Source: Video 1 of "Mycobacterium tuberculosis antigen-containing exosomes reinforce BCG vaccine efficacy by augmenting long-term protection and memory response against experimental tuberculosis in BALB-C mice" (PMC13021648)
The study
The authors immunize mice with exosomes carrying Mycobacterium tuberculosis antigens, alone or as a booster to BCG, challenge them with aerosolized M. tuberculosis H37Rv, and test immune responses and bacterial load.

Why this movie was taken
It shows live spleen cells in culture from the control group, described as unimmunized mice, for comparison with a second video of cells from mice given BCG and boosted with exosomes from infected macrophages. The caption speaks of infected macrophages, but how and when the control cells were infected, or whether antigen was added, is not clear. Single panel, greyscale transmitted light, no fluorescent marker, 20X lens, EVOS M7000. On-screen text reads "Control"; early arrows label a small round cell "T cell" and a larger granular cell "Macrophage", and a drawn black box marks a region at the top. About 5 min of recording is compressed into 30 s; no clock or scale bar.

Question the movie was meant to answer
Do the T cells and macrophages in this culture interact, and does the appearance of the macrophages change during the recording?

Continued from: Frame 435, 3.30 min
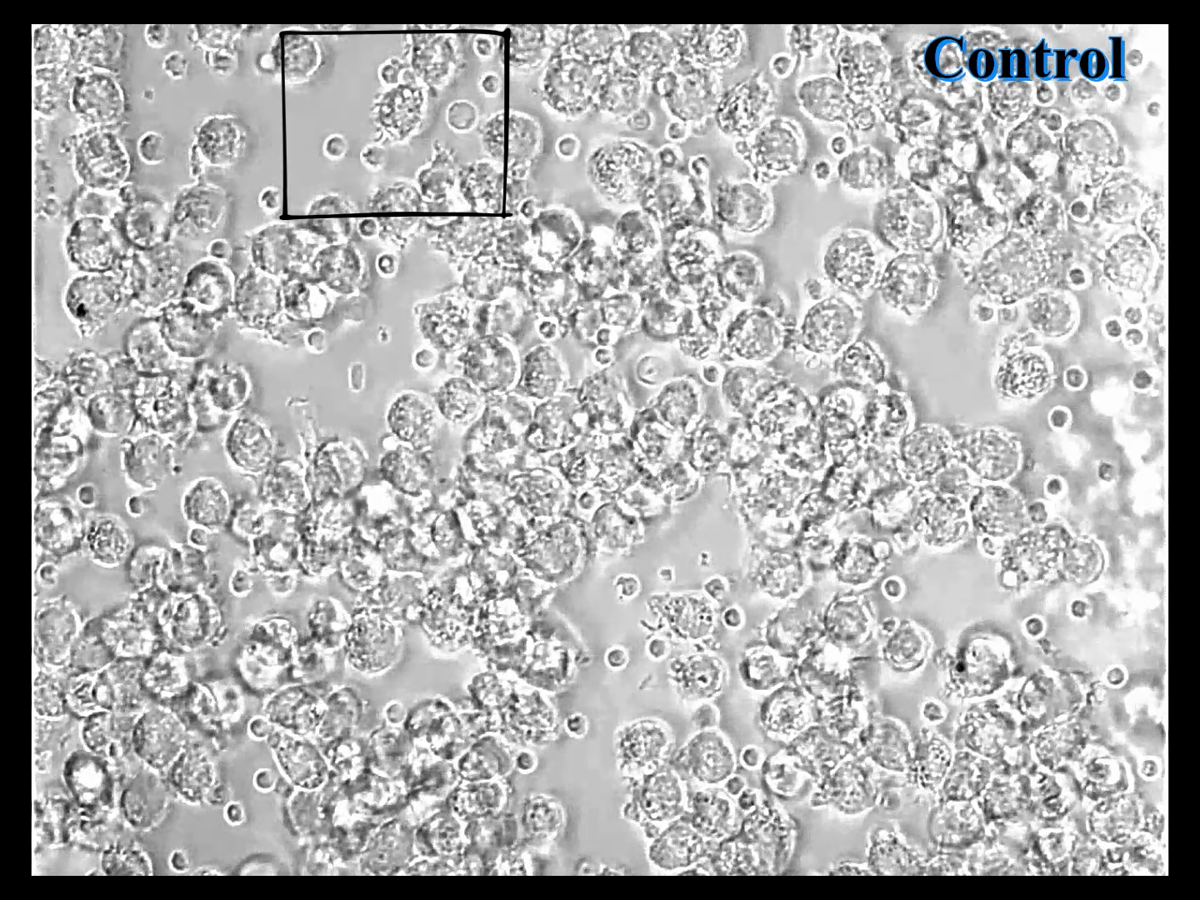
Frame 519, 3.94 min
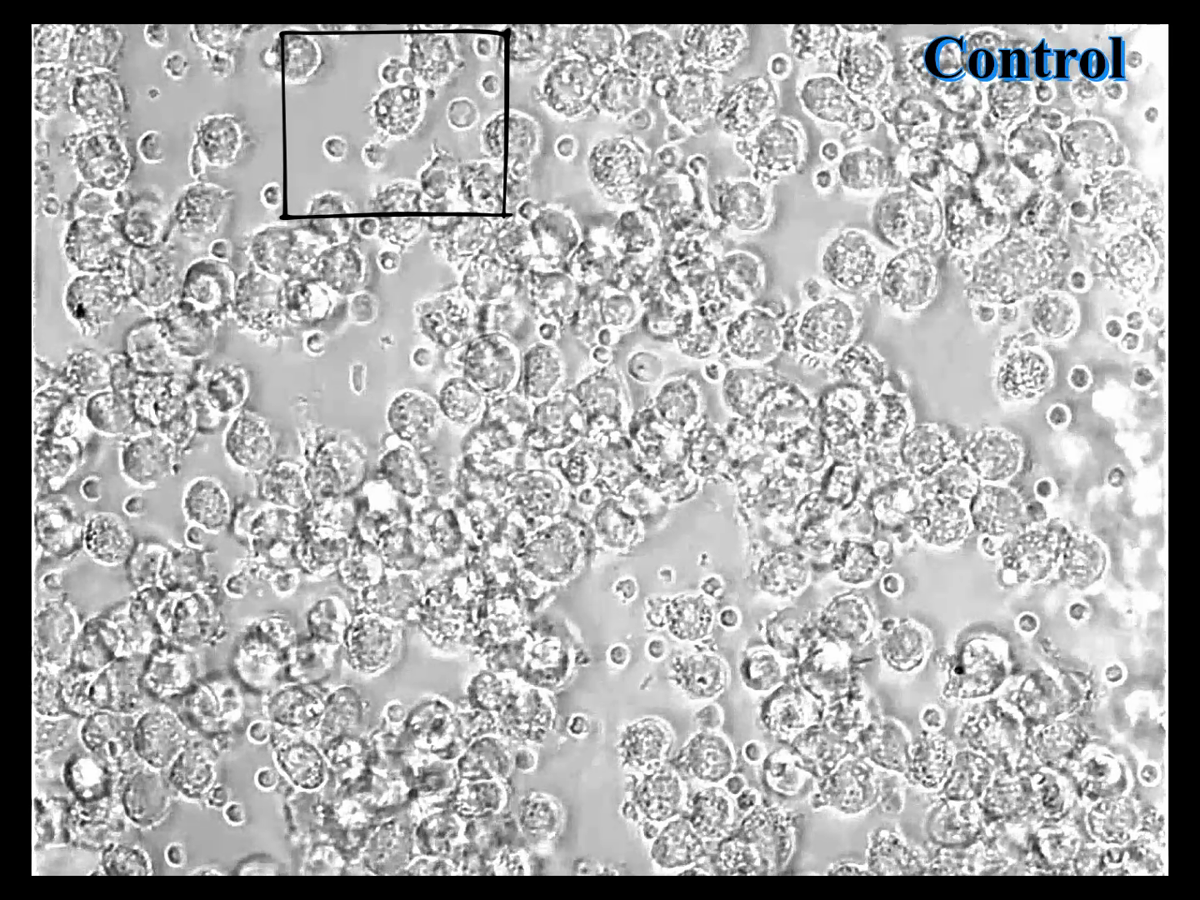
The oval macrophage keeps its link to the small cell below it. A pale, two-stranded process still spans the gap at 3.6 min and is fainter but traceable now, so the apparent contact has lasted at least half a minute. That fits a filopodium resting on a neighbour. The small cell shows no flattening or broad shared edge, and it has moved only a fraction of its diameter, so nothing shows antigen recognition. The macrophage itself has become rounder, with short spikes along its free side, and its clear, vacuole-like spots have shifted position, as mobile vacuoles would.

The projection at the lower box edge persists with its spikes, and the ragged cell's arm has curled back into a hook, a sign of active bending. The isolated macrophage outside the box keeps a mostly smooth rim with one small knob.

At the edge of the clump below the box, a ring beside a macrophage that had faded is distinct again. Since it was visible earlier at the same size, it is probably a pale cell or bleb moving through focus. The strand noted earlier has faded, so capture of a particle is not supported.

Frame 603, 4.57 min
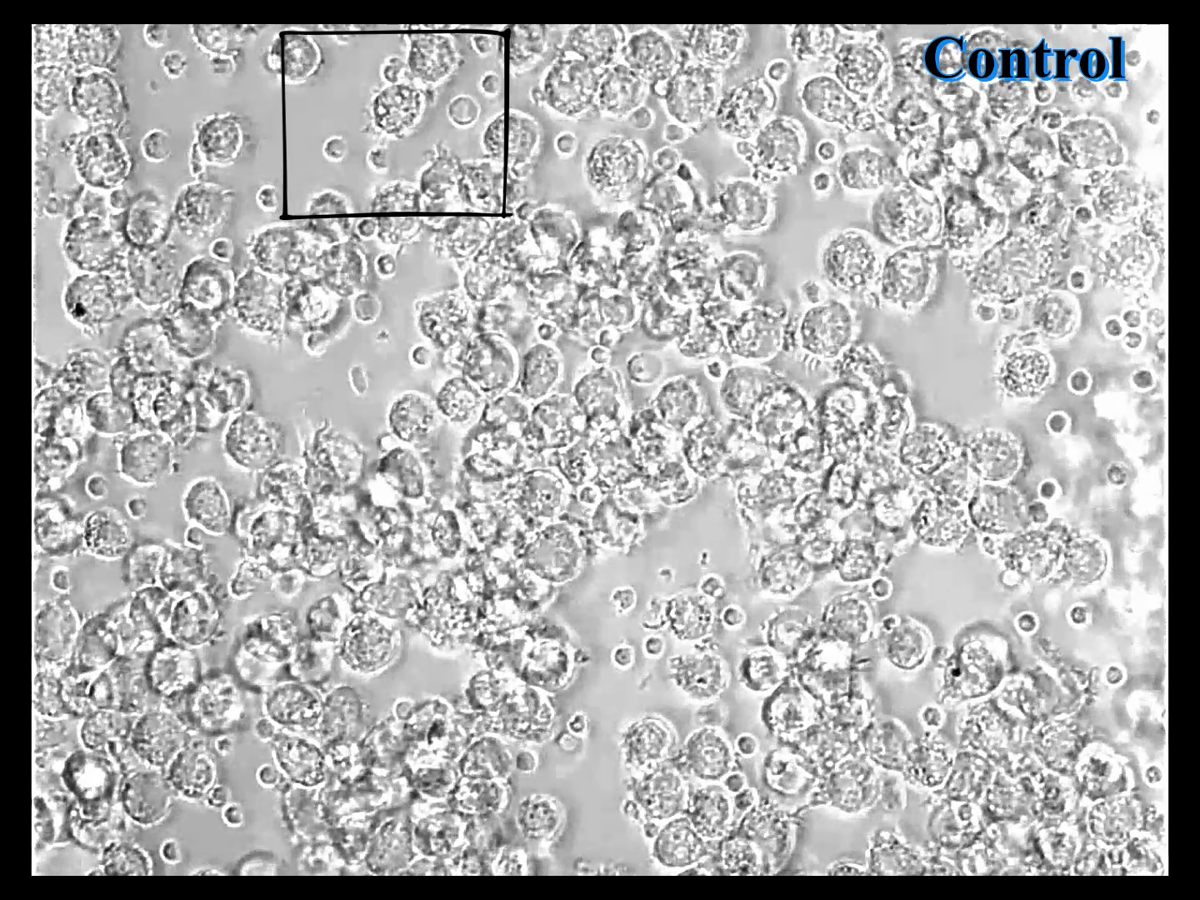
Macrophages and small cells now shift against each other in several places, without a synapse. In the clump beside the box, a small round cell that has been drifting toward a macrophage moves about half its diameter onto that cell's margin and darkens into a teardrop shape. It could be polarizing as it climbs, or being tilted or overlapped by the macrophage; a small cell at the same macrophage looked equally dark early on and then became a plain ring, so depth may explain the shading.

The oval macrophage's process to the small cell below has become a faint haze while the cell edges away, so that contact is loosening. The ragged cell's arm has straightened and swung toward a different small cell but does not yet touch it. The projection at the lower box edge still branches into several spikes.

In the clump below the box, a pale curved margin has sharpened between a macrophage and a small round cell at its end. A faint version lay there from the start, so it is probably a macrophage's edge or halo changing focus, not a new lamella. The pale boxed cell keeps its width, with no sign of swelling.

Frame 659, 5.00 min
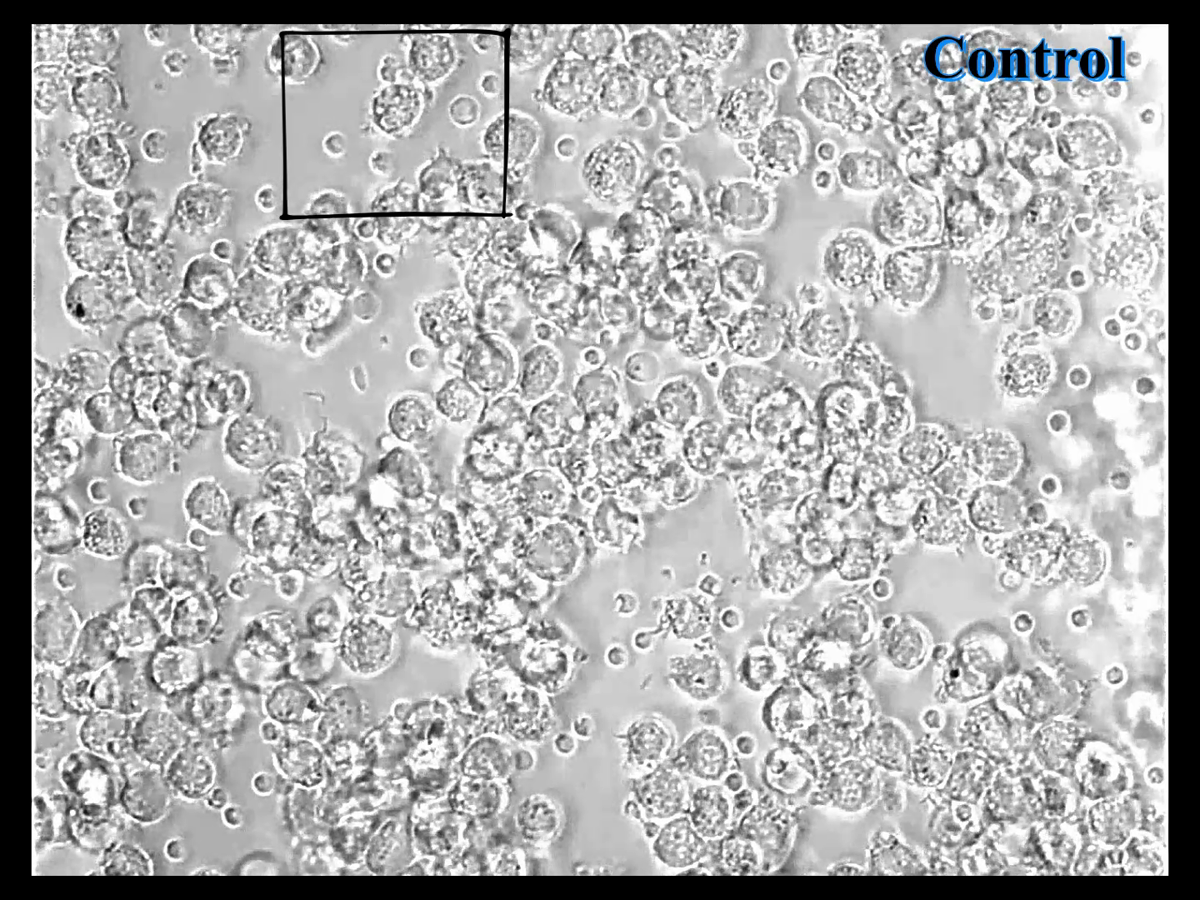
In the last seconds a macrophage-like cell touches a lymphocyte-like one. The arm of the ragged granular cell sweeps on, and from about 4.9 min its tip joins the rim of a small round cell, which it still holds, or rests on, at the end. The arm formed well before it met anything, so this is probably probing, not a response to that cell. The small cell stays round, and a few seconds cannot tell passing touch from recognition.

Elsewhere contacts loosen or stay ambiguous. The small cell below the oval macrophage now lies clear of it. The dark teardrop cell has become a round ring with a bright centre over its macrophage's margin, so its dark shape was probably optical, although it did move there. The boxed small cell still touches its partner without flattening.

In the clump below the box, the pale curved margin and the small round cell at its end now look like one sausage-shaped lobe. Both were there separately before, so this is overlap, not a new bleb. Another macrophage there has extended a thin, curved process, with the loose strand lying free beyond it. The pale cell remains intact, so lysis is unsupported.

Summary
Macrophages display microbial peptides on MHC molecules, and T cells test them by touch. A matching T cell normally stops, forms a synapse and delivers signals such as IFN-γ. In this control culture, macrophages did most of the reaching, while the lymphocyte-like cells stayed round and showed no clear sign of searching. From 0.00 to 1.38 min, most macrophages were rounded and granular, and the arrowed T cell stayed apart. By 2.02 min a macrophage at the lower box edge had lengthened a point into a projection that persisted, branching, to the end. From about 2.8 min the oval macrophage sent thin processes toward the small cell below it; they appeared to touch it from 3.3 to about 4 min, then faded. A ragged granular cell below the centre formed a hooked arm by 2.66 min, swung it about, and met a small round cell with its tip at about 4.9 min. None visibly spread or migrated. Typical small cells moved about a third of their diameter in 5 min and the most mobile little more than one, far below the more than 10 µm per minute averaged by T cells in lymph nodes [PMC4865483]. The arrowed T cell barely moved. The first seconds are poorly resolved, and slow focus changes probably exaggerate some differences.

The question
The movie answers this partly. Contacts do occur: one boxed pair touches throughout (0.00 to 5.00 min), the oval macrophage's process appears to touch a small cell for at least half a minute (3.30 to 3.94 min), the ragged cell's arm reaches another in the last seconds, and a small cell shifts onto a macrophage's margin between 3.94 and 5.00 min. However, no lymphocyte visibly flattens against a macrophage or forms a broad shared edge, so productive interaction is not shown. Macrophage appearance does change: projections, spikes and arms form and bend from about 2 min, and the oval cell becomes rounder. These changes are modest, and the processes formed before any visible new lymphocyte contact. Without markers, cell identity, infection, recognition and activation remain unproven, and this video alone cannot show an effect of vaccination.

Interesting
First, macrophage processes, not crawling T cells, made the new contacts. This could be constitutive probing, settling onto the dish or a response to infection or handling; macrophages ruffle constitutively and more when activated [PMC8375126]. I am fairly sure the arm met the small cell in projection, but not of its meaning. Labelled F-actin, a calcium reporter in T cells and z-stacks, with and without antigen or an Arp2/3 inhibitor, would separate these.

Second, two pale rings, one in the box and one beside the clump below it, were present within the first minute and kept their size, the second fading and returning as focus changed. They could be emptied cells, blebs or thin intact cells. No emptying was seen, so confidence in death is low. Propidium iodide, annexin V and z-stacks would test it.

Third, a small round cell moved more than its own diameter onto a macrophage's margin, looking like a dark teardrop at 4.57 min and a bright-centred ring by 5.00 min. It could be climbing, being carried or being drawn in. The movement is clear; the shape change is probably optical. CD3 and F4/80 labels with a membrane dye and three-dimensional imaging would show which.

